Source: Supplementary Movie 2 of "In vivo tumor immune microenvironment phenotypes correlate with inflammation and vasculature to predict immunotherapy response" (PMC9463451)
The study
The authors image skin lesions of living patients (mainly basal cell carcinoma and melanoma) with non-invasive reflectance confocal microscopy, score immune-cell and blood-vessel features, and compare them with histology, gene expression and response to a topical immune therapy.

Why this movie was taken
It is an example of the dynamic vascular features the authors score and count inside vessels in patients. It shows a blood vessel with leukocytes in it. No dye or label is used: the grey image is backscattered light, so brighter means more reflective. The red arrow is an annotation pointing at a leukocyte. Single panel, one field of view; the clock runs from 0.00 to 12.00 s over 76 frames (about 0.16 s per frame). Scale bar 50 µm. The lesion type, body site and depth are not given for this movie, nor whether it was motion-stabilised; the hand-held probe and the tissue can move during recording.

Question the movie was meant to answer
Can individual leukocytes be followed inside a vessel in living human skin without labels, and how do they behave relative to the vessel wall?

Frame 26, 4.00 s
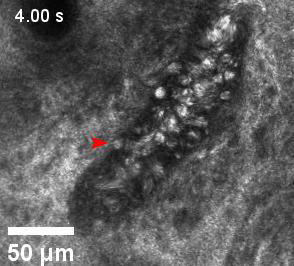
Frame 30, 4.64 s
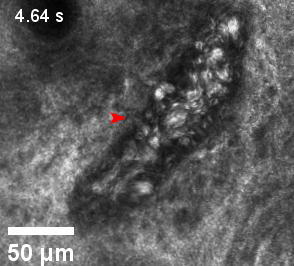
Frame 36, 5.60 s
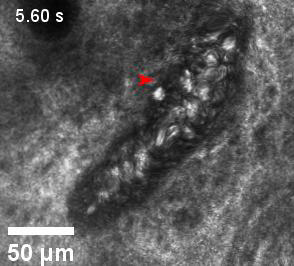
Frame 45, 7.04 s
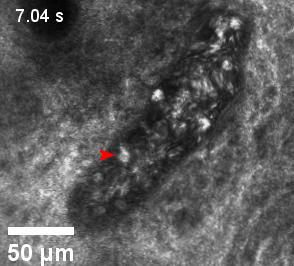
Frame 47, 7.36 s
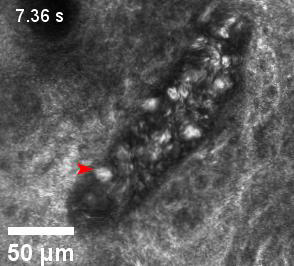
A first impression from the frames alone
Held leukocyte becomes tapered toward the incoming flow seconds before it yields. Seen: a round cell becomes teardrop-shaped with its point upstream from about 4.5 s and stays asymmetric in several later frames, while its centre moves only 1-3 µm; it yields near 7.2 s. Known: rolling neutrophils at high shear form rear membrane tethers. Inference: the taper may be rear anchorage under load, giving a label-free sign of weakening adhesion in human skin. A polarising cell, a tilt, or a small body touching its upstream side could look the same.

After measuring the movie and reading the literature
Stretched immune cell may be a motion-correction artefact
One white blood cell stuck to a skin vessel wall looks teardrop-shaped for about a second, but the change starts right after another cell touches it, fades before the cell lets go, and can be recreated by running frames of the round cell through our version of the paper's image-stabilising step.

What is missing comes first: unregistered frames are not available, there is one tapered cell in one recording, and the warp model clearly reproduces only one of the cell's three contacts.

A leukocyte sits on a skin vessel wall for about seven seconds, then leaves downstream. The first reader saw it become a teardrop pointing into the flow and suggested a rear anchor under load.

The taper is in the displayed movie. In frames 8-29 the cell is nearly round (aspect ratio 1.17, area 62 px); in frames 31-37 it is longer, larger and skewed upstream (1.44, 79 px). Neither drift nor the arrow makes it. All three movies are crops of one recording, so nothing here is an independent repeat.

The course does not suit anchorage. The main step comes one frame after another body touches the upstream side in frame 30, although slight pointing may begin at 28-29. The upstream edge moves further upstream, then retreats within about a second. In frames 44-45 the cell is still elongated but no longer points upstream; it leaves at 46-47. A second leukocyte pressed on it in frames 41-43, another possible trigger.

The Methods offer a simpler cause. Each frame was warped by demons registration to the already warped previous one. That the published movies had this treatment is inferred from Movie 3's curved edge and the noisier first frame. With my own demons code, 15 round-cell frames warped into frame 30 gave aspect ratio 1.57 and area 84 px; real frame 31 has 1.53 and 89 px. In 45 pairings without contact the cell stayed round (1.17). Chaining reproduced the fading tip, 7.8 to 6.2 px against 7.7 to 5.9 px. Histogram matching and different iteration counts did not change this.

Several results go against it. With stronger field smoothing, a setting the Methods do not state, the simulated ratio drops to 1.22-1.36. Contact 7 is not reproduced, and contact 41-43 does not discriminate. One chain variant did not shrink back. Real frame 31 is crisper than the simulation.

I therefore put artefact at about 65%, real contact deformation or overlap at 18%, tilt, focus or polarisation at 12%, and rear anchorage at 5%. The mechanism is untested; sufficiency is what was shown. Figures 1, 2, 5, 6 and 7 report no cell shape or release; Fig. S1b could not be displayed. The lesson is limited to this cell: its outline should not be read as adhesion mechanics without the unregistered frames.

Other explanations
1. Real deformation by, or brief overlap/fusion with, the passing body (about 18%). For: onset at contact, area gain, crisp tip, and the warp model fails at contact 7. Against: the warp alone gives the size, direction and fading seen after frame 30.
2. Tilt, focus or polarisation change (about 12%). For: area rises; left-tissue correlation dips 0.95 -> 0.90 at frames 30-31; slight pointing before contact. Against: that dip recovers by about frame 34 while the taper outlasts it; main step coincides with the contact.
3. Rear anchorage or tether under load, the reader's idea (about 5%). For: roughly upstream direction; elongation of rolling neutrophils under shear is known. Against: the point first extends upstream and area rises; upstream skew is gone in frames 44-45, before release; tethers are sub-micron. A second cell presses on it in frames 41-43 and passes over before release, so release has another possible trigger (1 event, untested as cause).
4. Tissue drift or arrow bleed (<1%): excluded by checks.

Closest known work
Nearest opened: PMC4928115 (passages). Side-view chamber; rolling mouse neutrophils pull rear tethers, look elongated, and microjump when a tether breaks. Same theme of upstream load-bearing; differs in membrane label, rolling rather than held cells, sub-micron tethers. It cites venule work on leukocyte deformation (Damiano 1996, Firrell & Lipowsky 1989; not opened).
PMC9463451 (source, opened): same movie and registration method; no shape analysis found.
PMC8230032 (opened, passages): tether review, including an arrested neutrophil with several tethers.
PMC10587353 (opened, passages): label-free rolling and adhesion in human oral mucosa; excludes cells that detach after brief contact.
PMC10431918 (CD31, uropod detachment) and PMC9142688 (PatchWarp): abstracts only, not opened.
Left as new: no biology. The only residue is a caution that demons registration can reshape a wall-held leukocyte in these movies; one search found no paper on this, which is weak evidence of absence.

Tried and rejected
- Drift (<=0.4 px) and arrow bleed excluded.
- My first claim that contact 7 supports the warp model rested on one source frame (171° real, 12° simulated); with five source frames it failed and is withdrawn.
- Contact 41-43: single pairings gave 1.22-1.50, three-frame mean 1.51; not discriminating.
- Smoothing 1.5 and 2.0 weaken the simulated stretch.
- Automated held-cell search mostly found static tissue; no taper-release statistic drawn.
- Border numbers are unreliable where tissue is dark; only the visible Movie 3 edge is used.
- Sharpness leans against the simulation in frame 31.

